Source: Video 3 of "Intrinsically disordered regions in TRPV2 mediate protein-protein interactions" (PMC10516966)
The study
The authors purify full-length rat TRPV2 made in yeast, reconstitute it densely into soy polar lipid membranes, place these on mica and image the channels one by one in buffer. They focus on the N- and C-terminal stretches that published structures do not resolve and that are predicted to be disordered.

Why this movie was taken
It is one of several used to look at neighbouring channels over time. No cells and no fluorescence are involved: a scanning tip records surface height, in false colour, brighter meaning higher (height range not stated for this movie). The imaged side is the intracellular one; each channel is a tetramer described as windmill-shaped. Left panel: single frames with a clock in seconds. Right panel: the same field as a 3 s time average, labelled ave(3s). Recorded at 1 frame/s, from 0 to 134 s. Buffer: 20 mM Hepes pH 8.0, 150 mM NaCl. Scale bar 10 nm.

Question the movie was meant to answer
How do individual channels and the spaces between neighbouring channels look, and does anything there change over time?

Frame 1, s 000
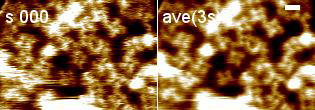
TRPV2 is a cation channel built from four identical subunits around one central pore. In TRPV structures generally, each subunit crosses the membrane with six helices and extends a large ankyrin-repeat domain into the cytosol. Those four domains form the windmill's arms, so the tip here touches the cytoplasmic face, where the channel's unresolved N- and C-terminal stretches are expected to lie. Disordered chains have no fixed shape and should sweep through positions faster than one scan per second, appearing as blur, streaks or fluctuating height between channels. The experiment asks whether neighbouring channels stay separate or are linked by such material, and for how long.

At the start, the channels are crowded but not in a regular lattice. Several show lobes around a lower centre about 10 nm across, clearest in the 3 s average, as expected for tetramers. Low gaps between them are probably lipid, while in other places channels seem to touch. Much taller masses sit among them, perhaps aggregated or loosely bound protein; their identity cannot be read from height. Toward the left, channel outlines break into streaks along the scan lines, suggesting mobile or soft material, although unstable tip tracking beside tall objects would look similar. One frame cannot establish a link between channels.

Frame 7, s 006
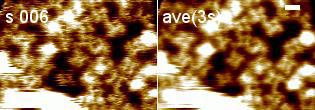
The channels barely diffuse over these six seconds. Tetramers and the low lipid gaps between them keep their places from scan to scan, as expected for protein packed this densely on mica. The mobile part is the tall material. The large mass beside the lower channels covers its left-hand neighbours within a single scan, between s 003 and s 004, pulls partly back at s 005 and covers them again at s 006, while the upper mass thins slightly. Jumping on and off within a second looks like loosely held protein or lipid, perhaps pushed by the tip, rather than channels changing shape or diffusing.

The streaked region at the left resolves into lobed, channel-like particles at s 002, then streaks again beside the advancing mass. That favours poor tracking or loose material there over a lasting feature of those channels. One lower-lying particle, ringed by gaps, stays put throughout, perhaps a channel seated differently in the membrane. To its right, parts of two or three channels rise by s 006; flexible termini gathering on top could do this, but so could adsorbed material. No persistent link between channels is established yet.

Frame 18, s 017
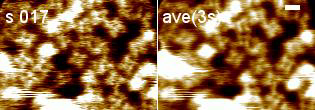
The tall loose material does not settle on the array. Its lower mass reaches up over the left-hand channels at s 008, is off them at s 009 and s 012, covers them again at s 013 and has withdrawn by s 015. Below them, at the corner nearest the mass, it never fully clears but frays and spreads from scan to scan. Channels reappear in place each time, which suggests weakly held material pushed by the tip or tethered nearby rather than channels rearranging.

The low-lying particle, which I had described as staying put, now changes: its lobes stand out more by s 013–015, the gap on its left narrows, and by s 017 it is streaked and that gap is partly filled. It may be shifting or rocking, or flexible material may be reaching across; one scan cannot decide.

An intermediate-height ridge runs from the tall spot above toward the left-hand channels, sharpest at s 012. It is a candidate link, but termini, a channel's edge and adsorbed protein would look alike.

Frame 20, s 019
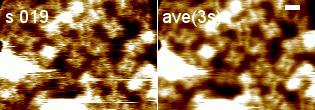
The tall loose material changes place while most of the array stays where it was. The lower mass draws back from the left corner by s 018–019, and in the same scan, s 019, a broad tall wedge appears over the left-hand channels above it. One loosely held body shifting its weight, or being pushed by the tip, would do this; arrival within a second fits that better than protein moving through the membrane. The averages pool each scan with the few that follow it, so the cover already visible in the s 017 average is this same wedge.

The low-lying particle stays faint and streaked, and material now crosses the gap on its left. At s 018, before the wedge arrives, the gap is dark only beneath the tall spot; alongside the particle it is filled to about the particle's own height, and at s 019 the wedge's edge reaches across too. Flexible termini could span the gap at s 018, but streaked loose protein arriving just ahead of the wedge is at least as likely. The gap below opens toward the left as the lower mass leaves. Intermediate-height material persists beneath the tall spot, though the wedge hides where it would end.

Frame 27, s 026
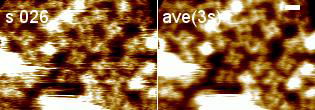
The tall loose material now lingers on the left-hand channels, so my claim that it does not settle needs softening: the wedge that arrived at s 019 is present in every scan shown up to s 026, with only its tip fraying and pulling back. It may be lodged there for now, although tip forces could still be shaping it.

The low-lying channel gains a neighbour. From about s 020 intermediate-height material fills the dark band between it and the high spot on its right, and the averages show its lobes, back by s 024–025, running into that spot. Flexible termini meeting there could do this, but close packing or adsorbed protein would look the same. On its left the opposite happens: as the wedge tip retreats, the filling seen at s 018–020 goes and the gap becomes dark and continuous with the gap below, so no lasting bridge crosses there. Averaging sharpens the four-lobed channel above, a stable tetramer with a noisy surface.

Farther right, intermediate-height streaks partly fill a broad gap at s 020 but are gone by s 021. A tall object at the field's edge rises on the same scan lines, so a brief tracking error is likelier than a sweeping terminus.

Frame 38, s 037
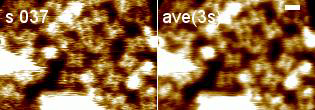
The low-lying channel rises. Until s 031 it is fainter than every tetramer around it; over s 032–035 its lobes come up to nearly the height of the channel above, and they stay well above their earlier level to s 037. Its contact with the high spot on the right persists meanwhile, so the channel may have tilted or lifted against that neighbour, or gained flexible material on its cytoplasmic face. The lower tall mass edges closer from s 033 and the gap beneath shallows at the same moment, so tracking beside the mass may add to the rise. Its recurring lobes, in nearly the same place at s 028, s 035 and s 037, show an intact tetramer.

The gap separating it from the left-hand group is shallow and uneven around s 032–036, then dark and continuous at s 037. That filling is weaker than at s 018–020 and little more than other gaps fluctuate, so a brief reach by flexible termini is possible but scan noise or fraying of the wedge would suffice.

A small high spot beside the isolated tall one stands out at s 030 and s 037 but is weaker between, perhaps a flexible terminus or adsorbed protein.

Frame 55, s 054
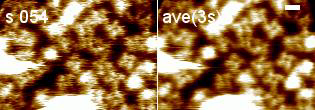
The low-lying tetramer stays raised and draws into contact with its neighbours above and to the right. The channel above has edged some 2–3 nm toward it since s 030, and from about s 048 to s 054 intermediate-height material fills the dark band between them, clearest in the averages, after a deeper band at s 043–046. The high spot on its right spreads into neighbouring material around s 046–051 and is compact again at s 054. Soft attached protein or flexible termini gathering between crowded channels would behave this way, but so would channels simply packing more closely.

The gap on its left behaves differently. It is shallow in places at s 043 and s 046 but no more than other gaps vary from scan to scan, and is continuous at s 048, s 051 and s 054, so nothing shows a contact there. The single-line streak at s 051 is a tip error, not a link.

Its lobed outline is most compact at s 046 and s 051, probably surface fluctuation rather than a resolved conformational change. The gap beneath reopens at s 040, so the lower mass's earlier approach was reversible, then partly fills by s 051. A broad, incomplete ring of lobes emerges above the narrowed left wedge, probably more than one channel.

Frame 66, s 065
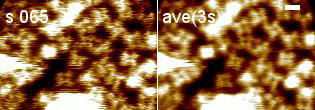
The low-lying tetramer keeps its raised height and separates more clearly from its left-hand neighbours. From s 058 the gap between them stays open, and by s 061–065 it is broad and dark beneath the isolated tall spot, as open lipid without protein across it would look. The line crossing it at s 056 is one scan line thick, so it is a tip error. The wedge pulls back over the same seconds, so part of the clearing may be loose material leaving the gap's edge rather than any terminus letting go.

The low-lying channel's four lobes are blurred by streaks at s 061 but form a compact windmill in the s 065 average, matching the lobed channel farther right. Noise over a stable tetramer explains this without a conformational change. Between this channel and the lobed one above it, the intermediate-height material that filled the band around s 050 is thinner: still present around s 058–060, weaker by s 062–065. The contact to its right weakens too. Close packing that relaxes or a flexible contact that loosens would look alike.

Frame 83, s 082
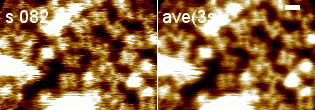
The lobed channel above the low-lying one shifts sideways by about 3 nm. Between s 079 and s 083 it slides toward the gap on its left, and a dark band is left where it had bordered its right-hand neighbours, while the tall spot and the channels farther right barely move. A tetramer can therefore still move within this packed array, perhaps after losing a contact on its right, though the tip may have pushed it.

The low-lying channel keeps its place and its height: it is again a compact windmill at s 082, as high as at any time so far and about level with the channel above, with a dark band separating the two. The intermediate material between them therefore looks like a reversible contact at most.

The gap on its left is open at s 068, shows a shallow neck at s 071 and is dark and continuous by s 074. Shallow filling recurs around s 076–079, when sharp lines from tip errors cross it, and it is open at s 082. None of this reaches the height of the channels, so it is no secure sign of termini reaching over. The lower tall mass recedes around s 071–074, then spreads back.

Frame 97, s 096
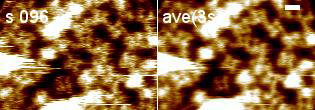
The low-lying tetramer drops and comes apart from its surroundings, falling back to about the height it had in the first half-minute. At s 082–084 its lobes stand close to the height of the channel above. It is clearly lower from about s 087, and by s 096 it is a dim lobed ring, some 3 nm nearer the lower left, with low membrane almost all around it and a clear gap from the high spot on its right. The rise at s 032–035 was thus reversible, as a channel passing between two seatings would be. Nearby channels keep their height, so this is not a general contrast change, though line levelling beside the tall masses could exaggerate it.

The drop follows within seconds of the upper channel's sideways shift, and contact on the right loosens as it begins. If neighbours, or flexible termini reaching from them, held the low channel up, that rearrangement may have released it; the order alone does not prove this. It may now sit deeper, tilt or compact its cytoplasmic domain; loss of material from its top is also possible. The lobed channel above keeps its new place.

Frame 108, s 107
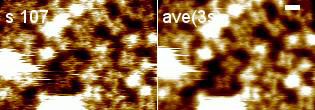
The low-lying tetramer does not stay isolated: from about s 102 it regains contact with the lobed channel above it. At s 096–098 it is a dim, compact ring with low membrane around it. Its outline then blurs, and from s 103 intermediate-height material fills the dark band between the two channels, clearest in the averages and already thinning by s 107. Flexible termini re-engaging could do this, but the upper channel also looks lower by s 107 and perhaps leans toward its neighbour, so close packing or tilting remains possible. The separation was therefore reversible on this side within seconds, although the low channel has not regained its raised height.

The high spot on its right shrinks to about half between s 103 and s 107, as expected if flexible protein folded away or adsorbed material left. The left gap is slightly filled at s 107, but the wedge has broadened on neighbouring scan lines, so tracking or line levelling may contribute to that and to the upper channel's drop.

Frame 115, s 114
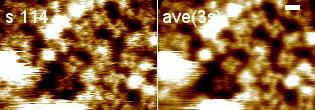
The low-lying tetramer stays low but intact: from s 108 to s 113 the averages show a dim four-lobed windmill in nearly the same place. A channel losing its fold should not keep this outline, so a deeper or tilted seating, or a more compact cytoplasmic face, remains more likely.

The left gap, slightly filled at s 107, is open at s 108 as the wedge pulls back and remains essentially open to s 114. That filling, and the upper channel's apparent drop, which also reverses, were therefore probably tracking or line-levelling effects rather than termini or leaning. The single line reaching in at s 113 is a tip error.

Between the two tetramers, the intermediate-height material is shallow and patchy again, so the contact regained around s 102 lasted only about five seconds. The high spot to the right keeps shrinking, is smallest around s 110–113, and begins to stand out again at s 114. Contact to its left is weakest over the same seconds, so the material in that band and the spot seem to thin together, as flexible protein or loosely held material leaving both would. The low channel's extra dimming at s 114 coincides with a broader wedge, so it may not be real sinking.

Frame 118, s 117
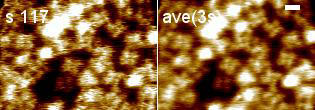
The tall loose material lets go of the left-hand channels within one scan. The wedge and the lower mass both cover their neighbours at s 116. By s 117 the wedge is gone, and only small lumps remain of the lower mass. The s 117 average, which seems to include later scans, is also clear. Losing both together suggests one weakly held aggregate, or material swept off by the tip; neither requires channels to move. Lobed, channel-like particles and a small high spot reappear where the wedge lay, so the array beneath survived.

This also tests the low-lying tetramer. It remains a dim ring, still well below its neighbours, with the left gap broad and open, although the masses that could distort line levelling have gone. I was too cautious at s 114: much of its low height is probably real, from deeper or tilted seating or a compacted cytoplasmic face. No bridge crosses the left gap.

A new high spot beside the upper mass at s 117 may be adsorbed material or gathered termini.

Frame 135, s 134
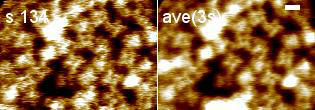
The low-lying tetramer stays low but partly regains contact with its surroundings. From s 120 its lobes stand out a little more than at s 117. By s 131–134 intermediate-height material joins it to the lobed channel above and reaches toward its right-hand neighbour, where the high spot shrinks at s 128 and is much lower by s 131. Flexible termini spreading from that spot could do this, but close packing or adsorbed protein could too. The channel above stands higher than it did under the wedge's scan lines, so line levelling may explain part of its closer join.

The gap on its left remains open, though a shallow neck separates the pocket beneath the tall spot from the main gap at s 131–134. That neck is no higher than other gaps fluctuate, so it is not evidence of a bridge, even with the wedge absent.

The new high spot beside the upper mass fades by s 123, as a transient attachment would. The s 133 and s 134 averages show the wedge and lower mass, which every single scan from s 117 lacks. Because each average pools its scan with the three that follow, the loose material had returned a second or two after the last scan shown: its departure lasted less than 20 s.

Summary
TRPV2 is a four-subunit cation channel. Its cytoplasmic ankyrin-repeat arms form the windmill scanned here, where the termini that structures leave unresolved (the first 73 and last 46 residues in one cryo-EM map of rat TRPV2 [PMC4820614]) are expected to project. The channels are crowded without a regular lattice, and most stay within a nanometre or two for 134 s. A few creep or step by 3–4 nm, so packing, the mica or mutual contacts restrain diffusion without abolishing it. Lobes flicker between scans but recur in the averages, as a stable tetramer with a soft or noisy surface would appear.

One low-lying tetramer changes most. It starts lower than its neighbours, joins material on its right from about s 020, rises at s 032–035 and stays raised to about s 086, with its fullest contact to the channel above at s 048–054. That upper channel steps about 3 nm sideways at s 079–083. From s 087 the low channel falls back to its starting height and is a dim, isolated ring by s 096. It then touches the upper channel briefly (s 102–107) and weakly again by s 131–134. A tall loose mass covers neighbours from s 004, jumps to the left-hand channels at s 019, vanishes between s 116 and s 117 and is back just after s 134.

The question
The movie answers this partly. Individual channels appear as lobed tetramers, clearest in the averages (s 000, s 065). Some spaces are deep and probably lipid; others hold intermediate-height material or narrow to apparent contact. These spaces do change: the low-lying channel gains, loses and partly regains contact above and to its right over seconds to tens of seconds. The gap on its left fills to channel height around s 018–020, just before and as loose material arrives; later shallow necks there are hardly larger than the fluctuation of other gaps. Reversible contacts through disordered termini would fit the first set, but the movie does not identify them: close packing, adsorbed protein and poor tracking beside tall masses remain alternatives. No lasting bridge across the left gap is shown.

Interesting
1. The low-lying tetramer rises and falls again without losing its lobes, within a few seconds each way. It may switch between two seatings or tilts, or between an extended and a compact cytoplasmic face, and the drop follows its neighbour's sideways step. Confidence is moderate that the changes are real, since the far channel holds its height and the low state persists at s 117 without the tall masses, but the rise begins as the lower mass edges closer; it is low for the cause. Heights measured against nearby lipid in many channels, with and without the termini, would test this.

2. The loose mass repeatedly returns to the same channels, even after leaving completely for under 20 s, suggesting tethering or a sticky site, perhaps aggregated TRPV2. Confidence is moderate that it is weakly held, low for its identity. Varying tip force and scan direction, or washing and repurifying, would separate tip-driven from intrinsic motion.

3. The high spot beside the low-lying tetramer halves at s 103–107 and is smallest at s 110–113, when the contact on its left is also weakest. Spot and contact material tend to grow and thin together, which argues against one simply unrolling into the other. Confidence is low, because a larger spot also blurs into the gap. Faster line scans, terminal truncations or antibody tags could test it.

